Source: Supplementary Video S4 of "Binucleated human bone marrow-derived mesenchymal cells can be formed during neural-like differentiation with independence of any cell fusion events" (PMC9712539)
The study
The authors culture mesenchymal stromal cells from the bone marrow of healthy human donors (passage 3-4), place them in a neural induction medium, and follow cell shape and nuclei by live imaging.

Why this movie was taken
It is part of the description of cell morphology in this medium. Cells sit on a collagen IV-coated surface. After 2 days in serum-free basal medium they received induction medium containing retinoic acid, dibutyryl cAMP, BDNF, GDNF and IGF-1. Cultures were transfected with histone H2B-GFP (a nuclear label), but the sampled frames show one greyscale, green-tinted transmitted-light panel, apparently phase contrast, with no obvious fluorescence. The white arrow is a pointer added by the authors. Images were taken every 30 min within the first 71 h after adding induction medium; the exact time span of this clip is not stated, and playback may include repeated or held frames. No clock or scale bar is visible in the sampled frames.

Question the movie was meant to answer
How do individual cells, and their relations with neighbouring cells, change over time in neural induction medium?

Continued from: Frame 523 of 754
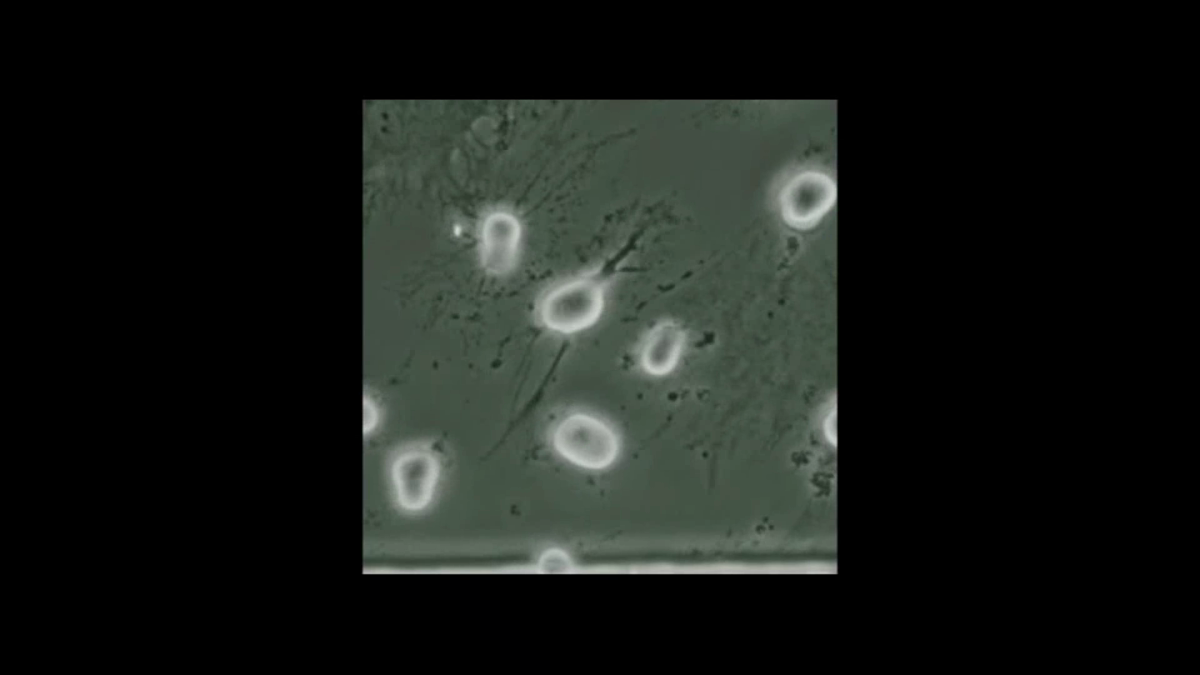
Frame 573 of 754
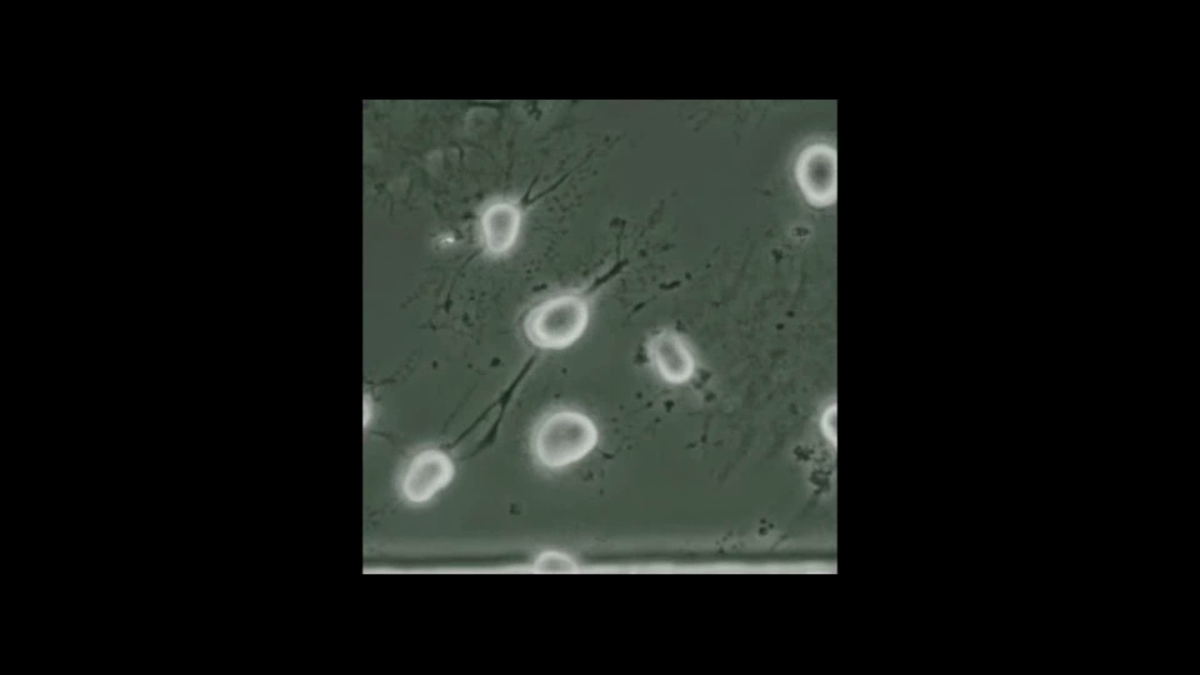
The arrowed cell now extends its leading process toward the rounded cell beyond the large sphere, the clearest approach between neighbours since the arms began to return. The process first thickens and forks at a small webbed node. The fork then shifts quickly back toward the body, leaving two long, near-parallel branches, before returning outward as their bases apparently merge. This fork probably unzips and rezips as adhesion and tension change, rather than growing afresh each time. One branch stays at the neighbour's edge, but the phase halo hides any contact, and a synapse cannot be inferred.

The body is drawn into a teardrop toward the opposite arm, then moves modestly toward the leading process while the opposite arm thins and loses branches. Both arms probably bear tension, with the leading side gaining.

The newly contracted cell thickens forked arms where its spokes had faded, then partly withdraws them, so that loss was not final; old tracks may be refilling. The narrowed cell swivels without gaining a lasting arm.

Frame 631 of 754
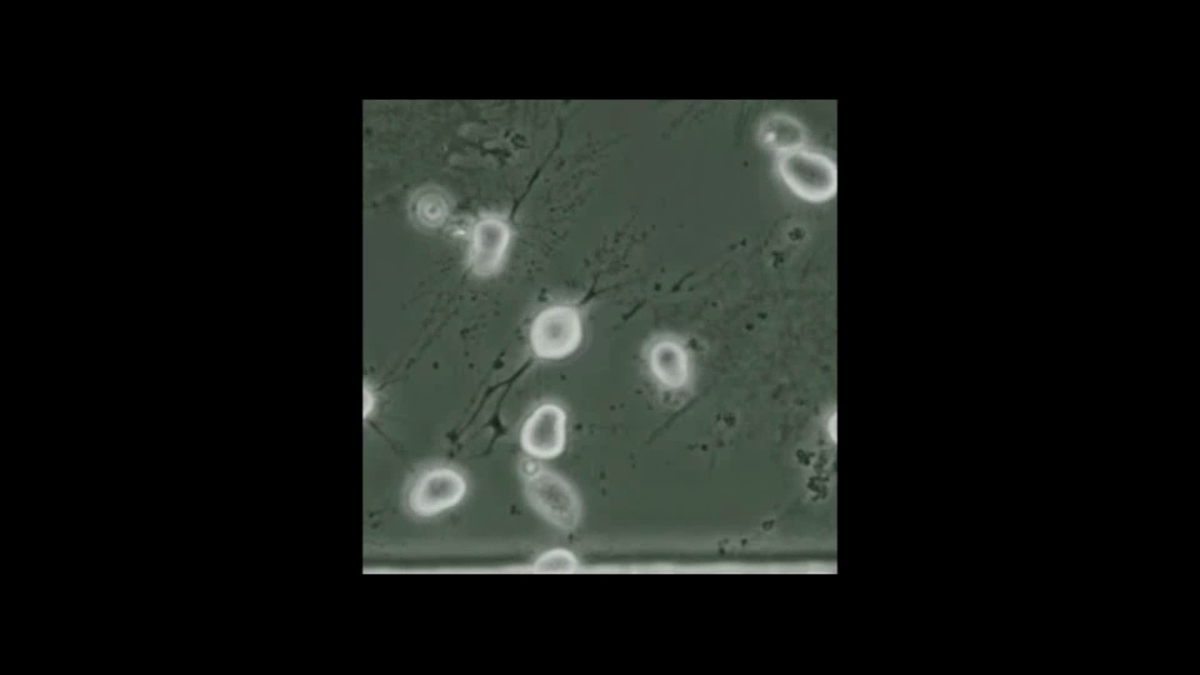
The arrowed cell keeps rebuilding its leading process without securing a lasting link to its neighbours. The fork opens almost to the body, closes into one thick shaft beside a dark swelling, then reopens into branches joined by small webs. The swelling stays near one spot throughout, as expected of branches zipping and unzipping between persistent adhesions; cultured axons do this as tension and adhesion change (PMC5478281). A fine thread also reaches from the swelling toward the large sphere, and a strand beside the sphere later points back, nearly bridging the gap before both vanish. A clear gap separates the branch tips from the other rounded neighbour, which has shifted away. The body rounds and its interior brightens, as before, while the opposite arm regrows a fork and then shrinks to a stub.

A pale, granular body abruptly settles beside the large sphere, which initially keeps its size, so it is not a division product. It is probably a loosely attached or dying cell carried in by the medium; other pale bodies appear elsewhere. The sphere then dents and shrinks to about three-quarters of its earlier outline, perhaps through volume loss or rotation, with early death possible. The newly contracted cell loses its arms, then shows one long strand toward the sheet, probably a refilled track.

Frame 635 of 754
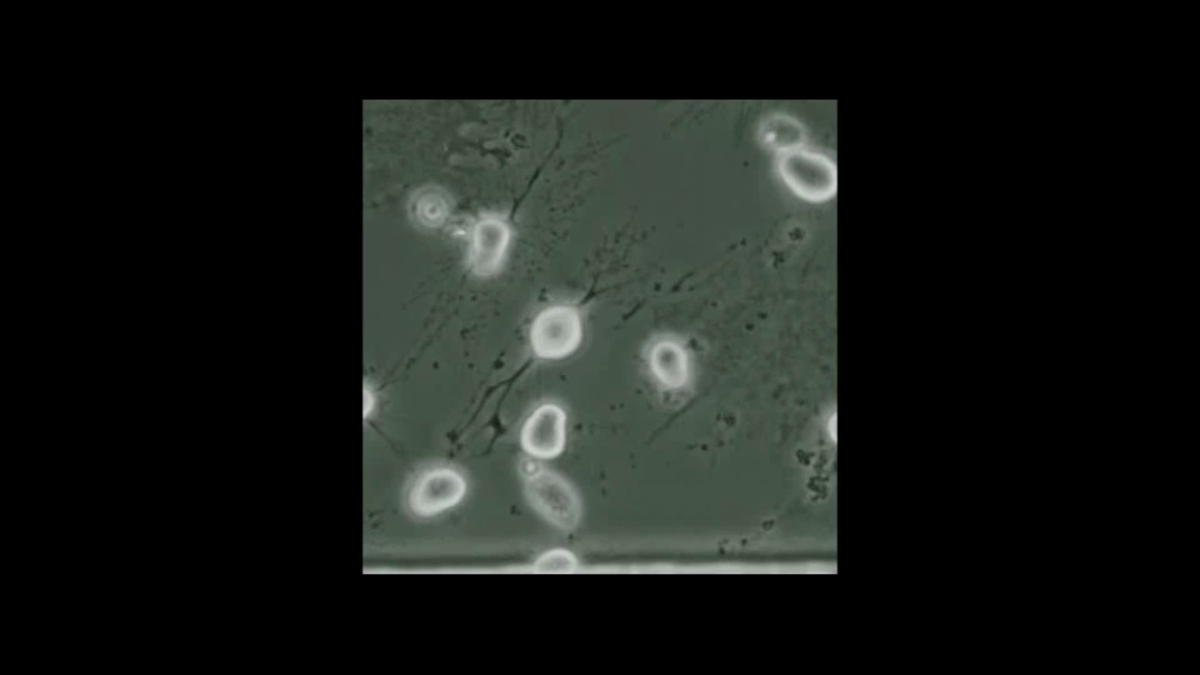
The cells show no change because the clip is still holding the image reached at frame 631; no biological time passes. The arrowed cell therefore keeps its round, bright body, its leading process still forks into branches joined by small webs, and the opposite arm remains a short, forked stub. The gap to the rounded neighbour stays open, and the pale body and indented sphere beside it hold their outlines.

This stillness says nothing about mechanical balance. It neither supports nor weakens the zipping explanation for the fork, and cannot settle whether the sphere is losing volume or dying.

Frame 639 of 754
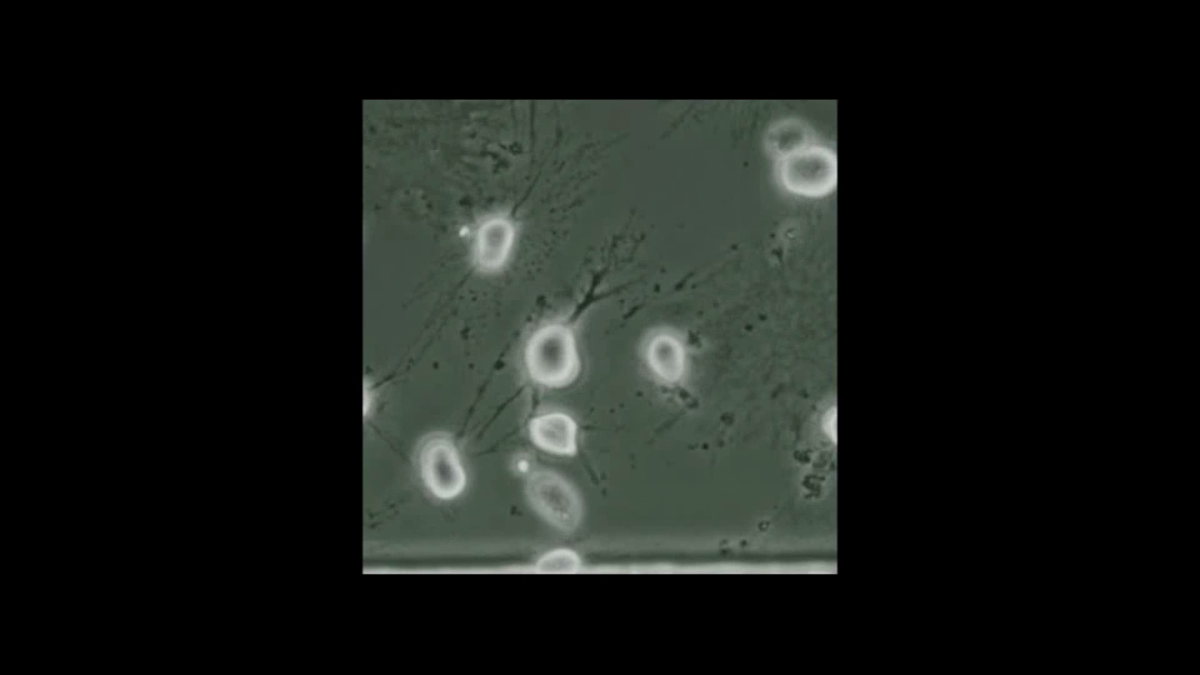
The arrowed cell shifts its cytoplasm and traction again. Within one imaging interval its body moves about two-fifths of a body length toward the leading side and becomes an oval with a darker interior, while the leading process loses its thick shaft and webs and is left as several thin, separate strands. This fits the fork unzipping up to the body as cytoplasm drains back. The opposite arm's fork barely moves, so the departing body exposes more shaft. Its branches also thicken along beaded tracks already there, probably by refilling, though regrowth is possible.

The rounded neighbour swings upright, and its near end now lies where the strands converge. The earlier gap has nearly closed, but the halo hides any junction, and some strands could be the neighbour's own.

The large sphere keeps shrinking: its outline is now about 40% smaller than before the decline began. It is also angular, with a strand beyond one corner and a small bright body nearby that could be a shed fragment. Some corners may be held by adhesions, but continuing volume loss makes early death more likely. The newly contracted cell's long strand thins.

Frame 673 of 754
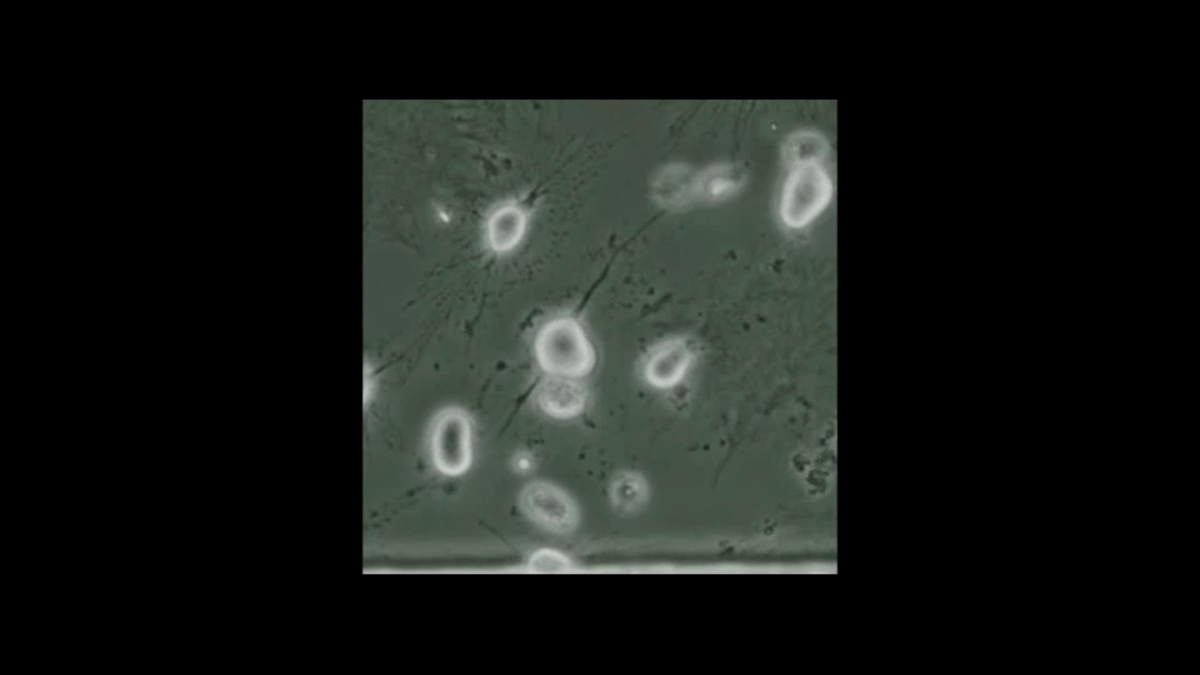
The large sphere now appears to die or lose its cell integrity, while the arrowed cell consolidates its arms. Within one imaging interval of its shrunken, angular stage, the sphere loses its bright halo and strands, and a larger, pale, granular body lies in the same place. Membrane failure after shrinkage would lower its refractive index and let it swell this way, although replacement by a drifting body is possible. The pale body then comes to lie against the arrowed cell, probably passively, since other pale bodies also arrive.

The arrowed cell's opposite arm closes its fork into one shaft, then lengthens to a pale pair of bodies that hides its tip. Zipping explains the merging, but the added reach favours outgrowth, with refilling of an old track possible. Meanwhile, its leading strands gather into a webbed node, then a single tapered process ending short of the rounded neighbour, so that approach again leaves no lasting link.

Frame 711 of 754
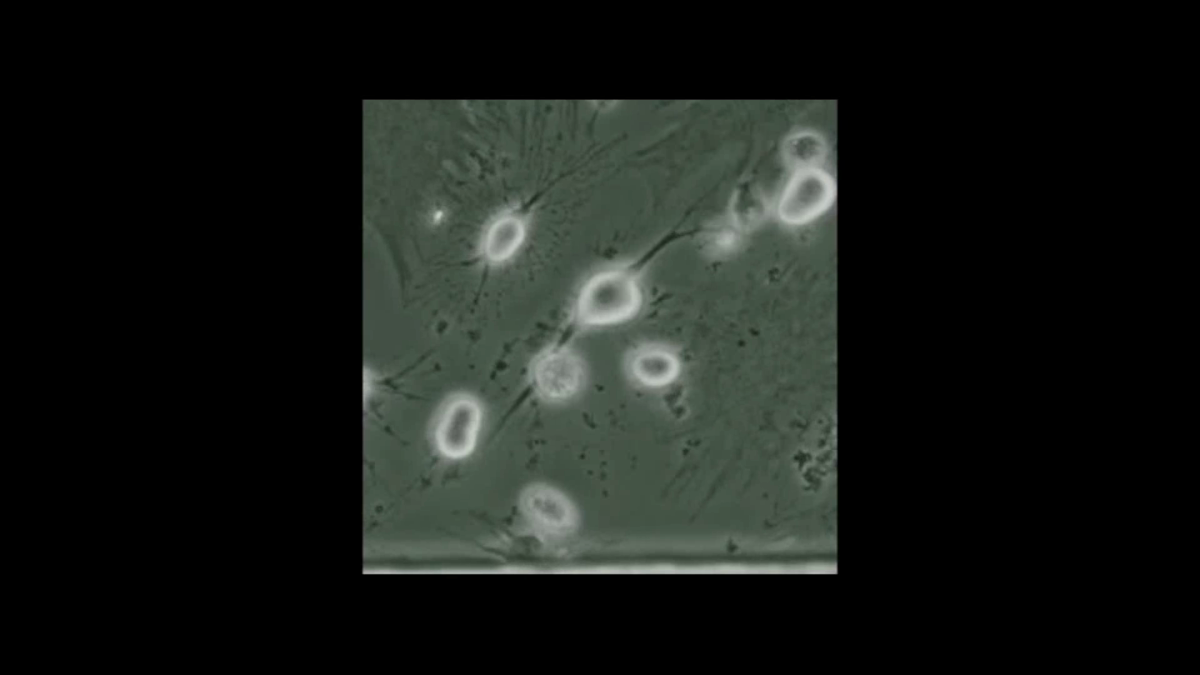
The arrowed cell reverses its polarity: the arm I have called opposite becomes the leading one, and the body moves about one body length along it. The arm first thickens, and as the pale bodies shift away, its hidden tip appears as a node that briefly swells and fans into several fine branches. The body creeps forward, then advances quickly while the node stays nearly fixed, so the arm shortens because the body approaches it. The tip probably grips the collagen while actomyosin pulls the body forward, drawing cytoplasm out of the swelling. The former leading process trails behind with a newly exposed thick shaft. Such movement is neuron-like, but mesenchymal cells migrate this way too.

The pale granular body is left beside the trailing arm, which favours passive contact. The rounded cell ringed by fibres thickens an arm along existing tracks, probably by refilling. The lower-margin round cell loses its halo, leaving flat, branched remnants; respreading or death could explain this.

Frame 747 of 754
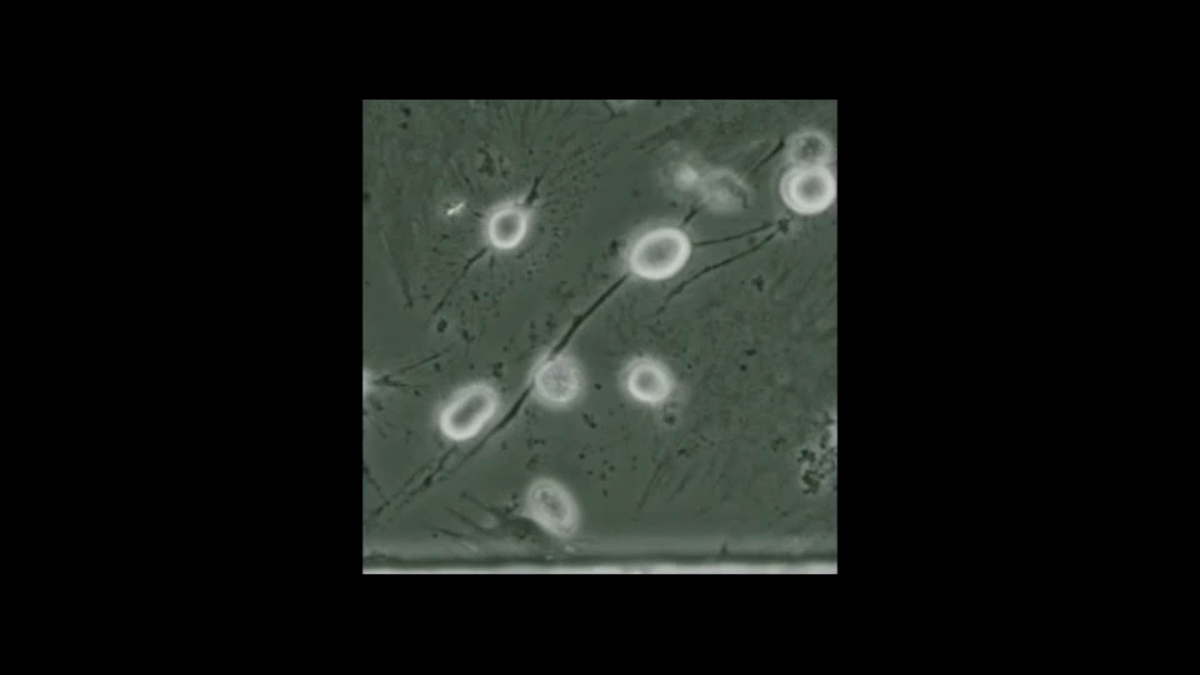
The arrowed cell resumes its migration by saltation. Its body first slips back about a third of its length while the leading arm thickens into a clear Y, pauses, then jumps about one body length up to the fork within one imaging interval and creeps on. The node I called this arm's tip now looks like a branch point, because both branches run well past it. As the body reaches it, the branches separate and thin, probably because anchored ends bear tension while actomyosin hauls the body forward and takes up the shared shaft.

The trailing arm stretches into one long, thick process past the pale granular body and alongside the rounded neighbour, beyond which it runs together with strands lying off that cell's far pole. The cell keeps a bipolar form without dividing.

One leading branch extends to the pale body resting on the rounded cell ahead, then is left as a stub and a far segment. The other reaches a dark node beside that rounded cell; a second strand running back from the node may be a peeled branch or a neighbour's. This is close apposition at both ends, not proof of a junction.

The lower-margin cell now has a flat, dark body with fanned processes, which favours respreading over death.

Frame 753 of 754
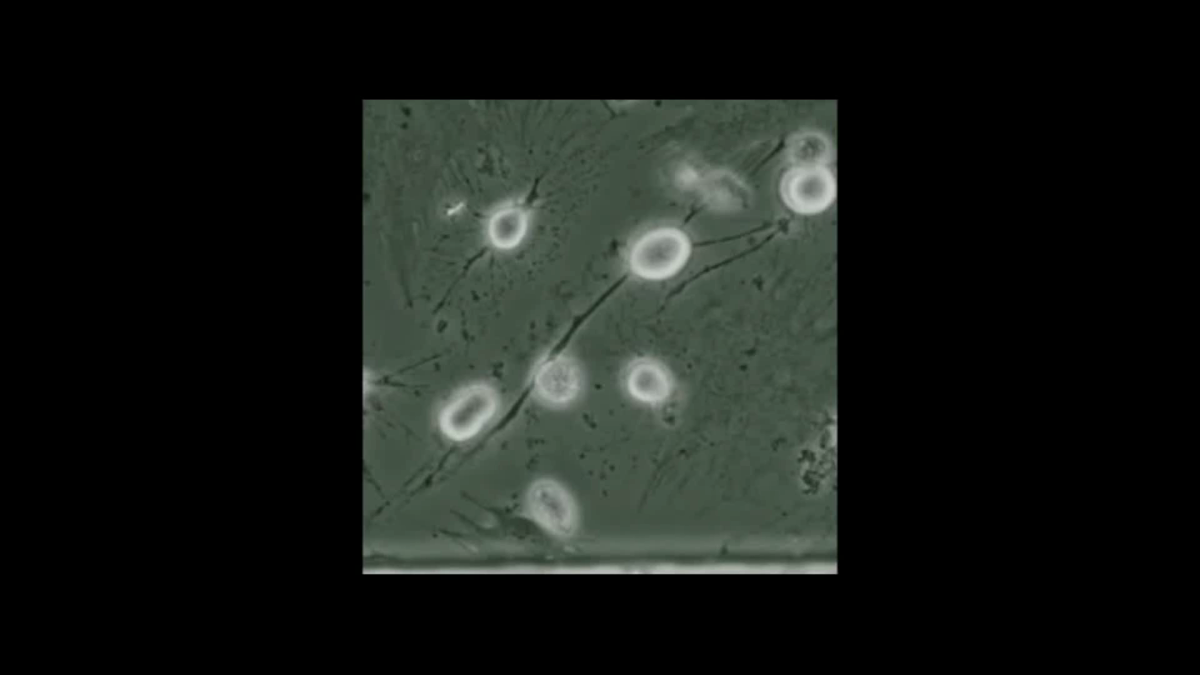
The cells show no change because the clip holds its final image from frame 747 onward, so this interval adds no biological time. The arrowed cell stays an intact oval between its long trailing process and its leading branches. The branch reaching the dark node beside the rounded cells ahead has not moved, and neither the second strand's origin nor any junction at the node is settled. The pale granular body also stays beside the trailing process. None of this is evidence that the bipolar form or the appositions have stabilised.

The clip therefore ends on one moment in a changeable sequence. Earlier, this cell rounded, rebuilt arms and moved along them without visible division, while its approaches to neighbours left no proven lasting link. That history suggests continuing remodelling of cytoskeleton and adhesions, but shape and movement alone cannot establish neuronal identity.

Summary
Stromal cell shape reflects a balance between adhesion to collagen, actomyosin tension and probably microtubule support; the induction medium probably shifts that balance through cAMP signalling. The clip holds each image for about eight frames and contains 91 distinct images, so at the stated 30 min interval it spans about 45 h if none were skipped.

At frame 1 most cells are flat, aligned spindles. By frames 63–107 (about 4–7 h) several have rounded, their sheets pulled in between anchored strips and their old arms left as beaded remnants. Through frames 107–383 round cells keep reshaping, but most arms are temporary and links fail; at least one neighbour stays flat. By frame 465 (about 28 h) the arrowed cell regrows an arm. It becomes bipolar and moves along that arm by frame 523, and its leading fork opens and closes until frame 639. The large sphere shrinks from about frame 623 and probably dies by frame 647. The arrowed cell then reverses direction (frame 711) and jumps forward (frame 731), ending as an oval between long processes, while one rounded cell at the lower margin apparently respreads. No division is visible.

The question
The movie answers partly. It shows clearly that individual cells change shape repeatedly: spindle to sphere (frames 1–107), then, in the arrowed cell, sphere to a branched, bipolar, moving cell (frames 447–753). Its arms were lost before new ones formed, so these are regrown rather than simply left over, although some may refill old tracks. Related work likewise reports new neurites growing from round stages of human bone marrow cells (PMC8187441). Not every cell follows this course.

Relations with neighbours also change: the aligned sheet gives way to separated bodies, early contacts are lost (frames 107–201), and later approaches near frames 573, 589–623 and 639 leave no lasting link. The clip ends with the arrowed cell's processes lying against or beside neighbours at both ends, but halos hide any junction. Neuronal identity and nuclear behaviour remain unanswered, since the frames show no marker or resolved nucleus. The clip has no control; elsewhere, such cells in non-inducing medium did not become neural-like (PMC10848534).

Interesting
First, the arrowed cell reverses polarity and moves in jumps (frames 673–747), with one jump of about a body length within 30 min. This could mean neuron-like translocation or ordinary mesenchymal traction; in related cultures the nucleus sits at the front of migrating round cells and can push out lobes (PMC10848534). I am confident of the movement, not the mechanism. Imaging H2B-GFP with a centrosome marker, with and without blebbistatin, would test it.

Second, its leading fork repeatedly opens and closes (frames 531–639) around a swelling that stays nearly fixed, suggesting branches that zip together between adhesions, as cultured axons do (PMC5478281). Confidence is moderate, because growth of new branches could look similar. A membrane label with paxillin and microtubule plus-end markers would separate these, and would show whether other arms refill old retraction tracks.

Third, the large sphere's outline shrinks by about 40% over roughly 1.5 h, then a larger, pale, granular body takes its place by frame 647 while nearby cells persist. This suggests volume loss followed by membrane failure, so rounding may precede either recovery or death. Confidence is moderate, as a drifting body could have replaced it. Propidium iodide and a caspase reporter, with single-cell tracking, would test this.

